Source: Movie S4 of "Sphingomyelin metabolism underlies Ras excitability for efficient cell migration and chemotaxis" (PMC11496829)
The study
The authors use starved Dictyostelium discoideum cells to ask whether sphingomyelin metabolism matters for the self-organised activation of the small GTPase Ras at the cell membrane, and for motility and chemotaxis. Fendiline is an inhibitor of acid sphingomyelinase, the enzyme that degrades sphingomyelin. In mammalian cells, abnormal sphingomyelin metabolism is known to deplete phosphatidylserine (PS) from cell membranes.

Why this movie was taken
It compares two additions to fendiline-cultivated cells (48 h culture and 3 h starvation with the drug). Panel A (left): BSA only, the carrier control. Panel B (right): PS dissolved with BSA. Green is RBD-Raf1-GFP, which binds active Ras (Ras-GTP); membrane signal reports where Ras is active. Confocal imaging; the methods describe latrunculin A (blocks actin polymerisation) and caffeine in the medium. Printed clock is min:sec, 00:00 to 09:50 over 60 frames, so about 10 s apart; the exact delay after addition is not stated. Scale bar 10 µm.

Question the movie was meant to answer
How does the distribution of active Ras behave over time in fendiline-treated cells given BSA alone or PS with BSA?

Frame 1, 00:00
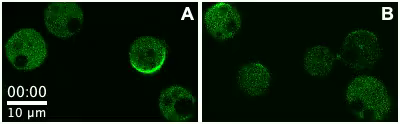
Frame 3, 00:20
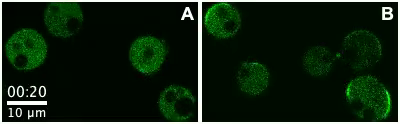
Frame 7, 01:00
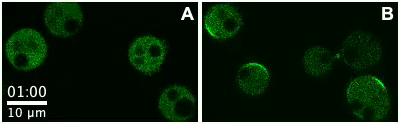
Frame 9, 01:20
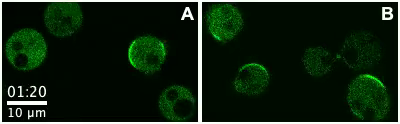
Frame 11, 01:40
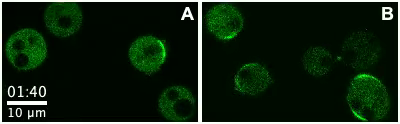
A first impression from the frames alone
New Ras pulses tend to ignite opposite the place where the previous pulse died. Seen: the pulse that ends at the top right (frame 15) is followed by ignition on the left/lower left (20-21). The one ending on the right (28) is followed by the upper left (33), and the one ending at the bottom/lower right (39) by the upper left (44). The exceptions are the pulse ending on the right (50), which is followed by the bottom (56), and the first transition, from the bottom to both flanks. Inference: the last membrane to switch off is the least recovered, so its antipode reaches threshold first. This would be a spatial memory of inhibition lasting across the 40-50 s quiet gap. A fixed asymmetry is an alternative, because three or four pulses travel broadly from left to right.

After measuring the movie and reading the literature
New Ras pulses avoid where the last faded
In 13 drug-treated or control cells other than the one first noticed, 15 of 26 new patches of active Ras started far from where the previous patch had faded and only 2 started near it, as expected if recently active membrane is still recovering or if the wave briefly leaves the optical slice.

Two limits come first. The test that would decide the mechanism, imaging the whole cell surface, cannot be run on single-slice movies, and the one BSA-treated cell that prompted the claim does not support it beyond chance.

That cell fires Ras pulses about every two minutes. Each arc sweeps part of the membrane and dies, and the imaged rim is then quiet for 40-50 s. Its five transitions from extinction to next ignition were about 76 (or 117, since two flanks lit together), 144, 167, 170 and 72 degrees. The reader's description is right, exceptions included, but one of the three good cases rests on a faint remnant in frames 38-39. Its pulses mostly start left and end right, and shuffling its own ignitions gives as strong a pattern 7-34% of the time.

Elsewhere I found 26 transitions in 13 cells with at least three quiet frames. Fifteen began 120 degrees or more from the last extinction and two within 60, where chance gives nearly nine each (rotation p=0.002; Movie S3 alone, 19 transitions, p=0.005). Most of these cells were SMase-treated or washed free of fendiline, so this is not a result about BSA cells. The reported setting is among the strongest of those tried. A looser one was near chance (p=0.21), and shuffling within cells fell below 0.05 in only 6 of 18 analyses. The pattern is avoidance of the old site: only 8 of 31 starts lie within 30 degrees of the antipode.

The likeliest cause is ordinary refractoriness, which is inferred. Time since last firing predicts ignition only weakly, and longer gaps do not weaken the avoidance.

The main rival is geometric: a wave crossing the top or bottom of a near-spherical cell would vanish and reappear on the far side, in about a minute at the observed speed. Cytosolic depletion could not reveal hidden domains, because vacuoles swamped the signal and its sign differed between cells. A fixed cell axis probably adds to the effect.

The source paper counts these transient domains and shows kymographs; in the passages and in Figs 2 and 6 it does not analyse where successive pulses start. Fig. 5 was not opened. The nearest known work, a 2024 model, states that waves take the path silent for longest. Crawling-cell studies describe local inhibition after a pseudopod and a positive memory for its old site. What remains new is a modest measurement of an expected property.

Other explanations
1. Out-of-slice passage (about 28%, not excluded). A wave crosses the top or bottom cap and re-enters on the far side. For: P2 covers roughly 225 deg in 70-80 s, so a half-turn takes about a minute, near the 40-50 s gaps; a 2024 model shows vertically travelling waves in an equatorial kymograph. Against: nothing decisive. The needed test is volumetric imaging, not available. The substitute, cytosolic depletion, failed: panel A on 0.99+-0.07, gap 1.01+-0.09, correlation with in-plane membrane -0.05; it had the expected sign in only one cell (S1 control, -0.38) and the wrong sign in 3D_l (+0.44).
2. Fixed cell asymmetry (about 15%, may add to the main cause). For: panel A ignites left and dies right; within-cell shuffles keep a mean cos of about -0.1 to -0.3. Against: successive ignition sites show little repeat preference (mean cos about 0.0-0.14); P5 ignites at 275 deg.
3. Chance or detection choice (about 7%). For: panel A alone is not significant against shuffling; threshold 0.35 is near chance. Against: mean cos was negative at every setting tried.

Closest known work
Nearest: PMC11079865 (opened), a PIP3 wave model on Dictyostelium-shaped membranes. Same: the front takes the path where the wave has been absent longest because it runs in its own inhibitory tail; vertical waves at the equator are shown. Differs: simulated continuous waves, no extinction-to-ignition angle. Left as new: the measured angle across quiet gaps in real cells.
PMC6432713 (opened in passages): Ras excitability in latrunculin-treated cells, stochastic excitation, delayed negative feedback, fragmented domains after LY294002; no successive-site statistics in the passages read.
PMC3310873 (opened in passages): local inhibitor makes a stopped pseudopod's vicinity refractory, with a longer memory favouring the old site. Same: local inhibition. Differs: crawling cells, pseudopods.
PMC7877599 (opened in passages): short-term memory (about 20 s) enhances a new pseudopod at the previous position; opposite sign.
PMC8479871 (opened in passages): curvature pinning; wave speed depends on refractory period.

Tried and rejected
- Panel A cell alone as proof: 5 transitions, shuffle p 0.07-0.34.
- Cytosolic RBD as a readout of hidden domains: no power, sign inconsistent between cells.
- Gap length against angle: rho -0.05, n=31.
- Recovery-age rank: weak, 0.56-0.62.
- Within-cell shuffle: below 0.05 in 6 of 18 analyses.
- Antipode targeting: 8 of 31 within 30 deg, chance about 5.
- First ellipse fits failed for some cells and were refitted with bounds. Cells with a bad fit (3C_r), near-continuous signal (3D_m) or weak signal (1fen) were dropped; sectors were masked in B_big and 3C_bl.
- Settings: 3 thresholds x 3 gaps and two earlier ones; pooled mean cos -0.09 to -0.42. The reported setting was chosen after seeing the grid, is among the strongest, and no multiple-testing correction was applied.
- Fig. 2B and 6B kymographs were viewed, not digitised. Not possible here: volumetric imaging, optogenetic probing.

